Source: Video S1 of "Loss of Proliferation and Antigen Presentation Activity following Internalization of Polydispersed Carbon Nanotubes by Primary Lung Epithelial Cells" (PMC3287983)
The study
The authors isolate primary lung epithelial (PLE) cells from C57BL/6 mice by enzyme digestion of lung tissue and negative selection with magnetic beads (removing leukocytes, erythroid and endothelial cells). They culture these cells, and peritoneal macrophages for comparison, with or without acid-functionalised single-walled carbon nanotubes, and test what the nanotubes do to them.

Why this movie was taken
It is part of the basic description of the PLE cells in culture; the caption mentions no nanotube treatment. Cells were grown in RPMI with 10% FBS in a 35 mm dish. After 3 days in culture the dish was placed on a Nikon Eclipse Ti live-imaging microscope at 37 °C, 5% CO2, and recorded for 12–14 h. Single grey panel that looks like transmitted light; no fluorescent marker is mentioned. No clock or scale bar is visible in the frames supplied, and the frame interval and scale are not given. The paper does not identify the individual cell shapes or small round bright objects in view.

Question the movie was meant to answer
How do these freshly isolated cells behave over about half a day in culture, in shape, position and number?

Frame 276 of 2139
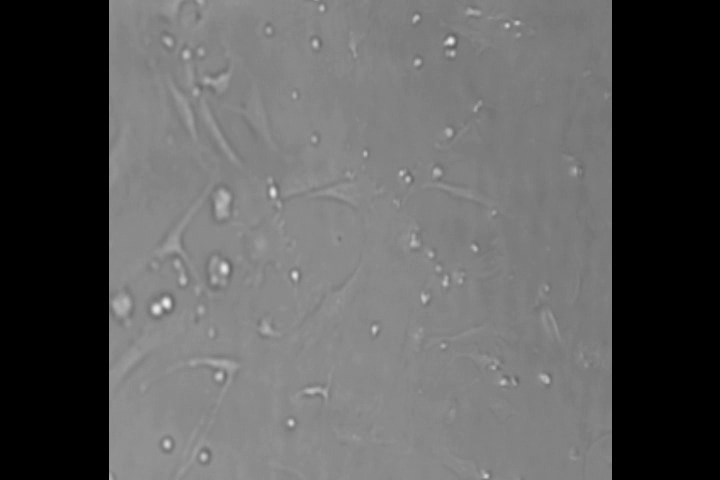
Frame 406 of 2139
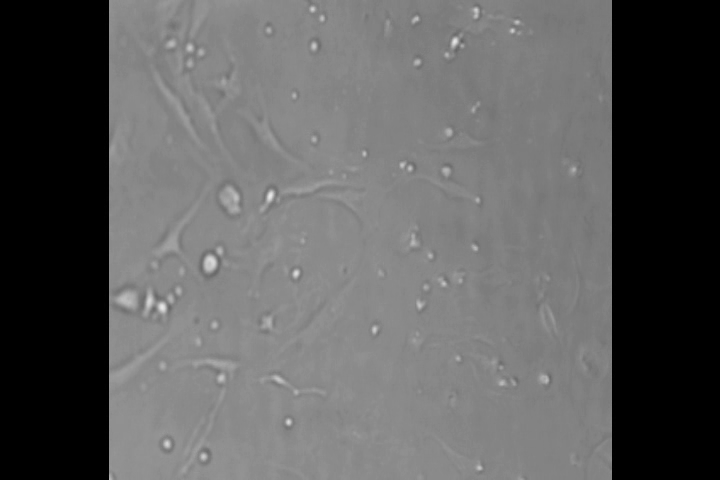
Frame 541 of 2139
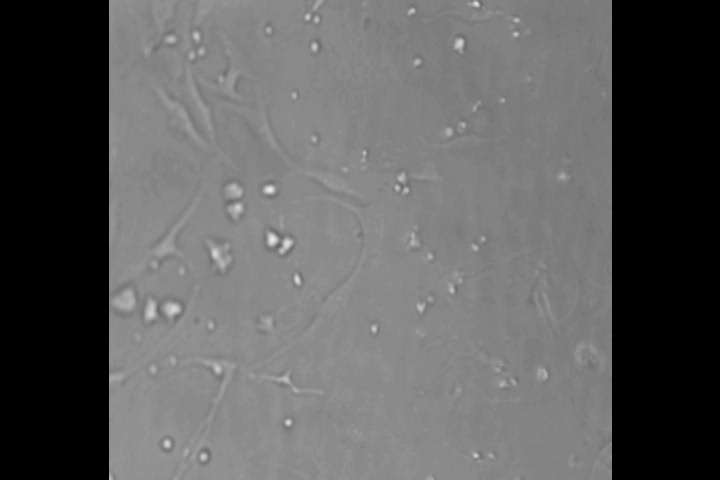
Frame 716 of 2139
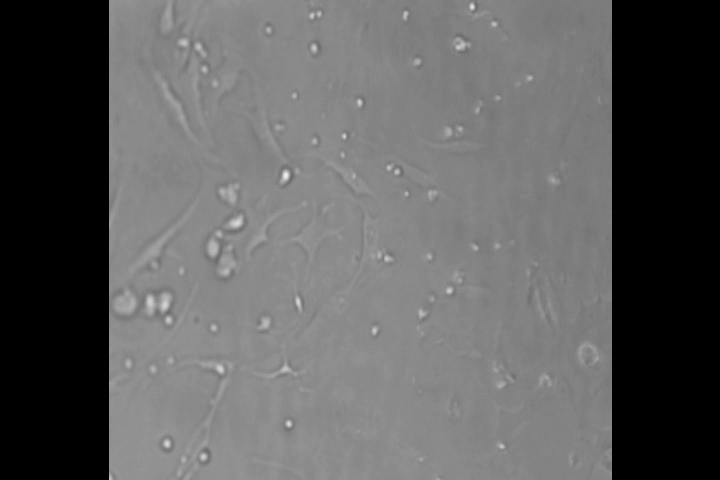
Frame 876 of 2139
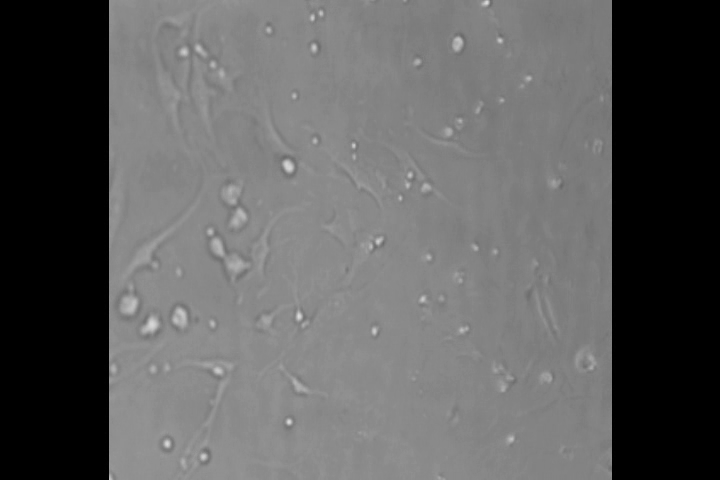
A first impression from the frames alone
Mitosis and cell cycle look too fast by a similar factor, which points to the time base and not to the cells. Seen: the compact cell is a smooth sphere at 245 and a pair at 276. One product divides between about 1343 and 1404, the other between 1587 (sphere) and 1641 (pair), so the two generation times are roughly 1100 and 1350 frames. Flat cell to pair takes about 30-36 frames elsewhere. Established: mitosis in cultured mammalian cells is usually tens of minutes and the cycle about a day. Inference: mitosis is about 3% of the cycle here, a normal proportion. Setting flat-to-pair equal to about 45 min gives about 1.3 min per frame, a cycle of about 24-30 h and a recording of about two days. Even spacing over 12-14 h gives a cycle of only about 6-9 h. Two independent biological clocks therefore agree with each other and disagree with the stated duration. If the stated duration is right, these primary cells divide remarkably fast.

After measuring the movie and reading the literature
Division movie probably spans days, not half a day
In nine of nine clearly timed divisions the rounded stage is so brief that, if the movie really lasted 12–14 hours, it would take only 5–9 minutes, and the one family that could be followed would have cycles of 6–9 hours, so the printed recording time probably does not fit this file.

The test that would settle this, original time stamps, cannot be run. What follows is a measured conflict and an inferred cause.

The observation is real. A compact cell near the left edge is a bright sphere at 237–257 and two spheres at 261. Both of its daughters can be followed through contacts with neighbours; one furrows at about 1387, the other at about 1590. The generation times are about 1128 and 1331 frames, for two of two daughters of a single cell.

The rounded stage is better sampled. In nine of nine clear divisions, four compact and five flat cells, rounding to furrow took 16–24 frames, mean 20.4. Values are similar early and late, so image spacing is roughly uniform. There was no splice, and controls with frozen frames would have been detected, although holds below four frames cannot be tested. A 12-frame ripple is most likely compression and gives no clock.

At the stated 12–14 h, these counts mean 5–9 min from rounding to furrow and a cycle of 6–9 h in this family. Published mammalian mitoses average 45 min from envelope breakdown to reformation, hardly depend on cycle length, and last about 30 min with a weakened checkpoint. Doubling times of 7–10 h exist in activated CD8 T cells and embryonic stem cells, but such cells should spend a larger part of the cycle dividing. Here the rounded stage is under 2%. Warming does not explain a two- to three-fold acceleration.

The simplest reading is that the caption's duration does not belong to this file. Setting the rounded stage to 20–29 min gives about 1.0–1.4 min per frame, 18–32 h cycles and a 35–51 h movie. The first reader's two days lies inside this range but is not pinned down.

Against it: 45 min is not the interval I measured, and the ruler comes from other cells. Only one lineage is complete. Neither daughter of a second dividing cell clearly divided in some 1640 frames, so the cycle value must not be extended to the culture. Some bright round cells do not clearly divide and one ambiguous case stays round for longer. Clear flat-cell divisions are bunched before frame 112, unexplained.

The paper uses the movie only to show that cells divide; the passages read give no frame interval or cycle length. Its control has 83% of cells in G1 and barely growing numbers, which sits poorly with a general 6–9 h cycle but cannot exclude a rare clone. The biology is ordinary: the apparent speed is most probably a labelling error that matters to anyone taking rates from this movie.

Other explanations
1. Stated time right, cells remarkably fast (about 4%). For: activated CD8 T cells double in 7.5 h, mouse ES cells in 10 h (PMC13458459). Against: needs 5–9 min from rounding to furrow in 9 of 9 divisions and two cell shapes, and a small mitotic fraction; control culture 83% G1, 9.3% S with number rising only slightly over 72 h, though these population values could miss a rare fast clone.
2. Lineage error (about 5%). For: contacts and small debris. Against: followed without visible loss. Even if true, the brief rounded stage still conflicts with the stated time.
3. Uneven spacing or a splice as the full explanation (about 3%). For: bunched early divisions. Against: 16–22 frames for four divisions before frame 112, 18–24 for five later; no jumps or holds.
4. Rounding is not mitosis. Against, for the nine counted: sphere, furrow, two products that re-spread. Bright round cells that do not clearly divide do exist and were not counted.
5. Cells too warm. Against: 40 °C shortens mitosis only from 49 to 41 min.

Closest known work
Nearest opened: PMC5077699. Same: brief, nearly constant mitosis in tracked cells, largely independent of cycle length. Differs: human and mouse lines with nuclear markers and a known clock; it supplies the ruler. What is left as new is only the mismatch between this file's cell timings and its caption.
PMC13458459 (opened): doubling 7.5 h CD8 T, 10 h mouse ES, 22.5 h NIH3T3; population values, no lung cells.
PMC6312317 (opened): same type of PLE culture, mostly type I by day 3–4; cites a 2016 PLE proliferation paper (Kumari and Saxena, Cell Biology: Research & Therapy) that I did not open and that could hold cycle data.
PMC10551030 (opened): label-free mitosis dataset; no usable durations in passages read.
PMC3880260 (opened): B-lymphocyte lineages over 108 h; no lung cells.
No print comment on this movie's time base was found in ten searches.

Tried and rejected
Acquisition rate from repeated images: a spectral peak near 12 frames (aliases 6, 3, 2.4) first looked like an image hold, and 3 frames per image would have fitted 1 image/min for 12 h, in favour of the stated time. It is also in static background, wanders between segments and does not match held-frame simulations, so it is most likely compression; a 3-frame hold remains untestable with every 4th frame.
Second full lineage: the upper cell's daughters gave none. One is bright near 1645–1649 and irregular, possibly two-lobed, near 1665; not scored as a division.
Bright round cells not scored as divisions: 639–659, which re-spreads unequally; near (455, 41), round 1021–1053, then elongated, with a small doublet at 1073; the future mother, bright at 5–65 and 97–157 without dividing. Thus brightness alone is not mitosis; if the (455, 41) event were a division, its rounded stage would exceed the range given.
Cell speed was not used as a clock: no scale.

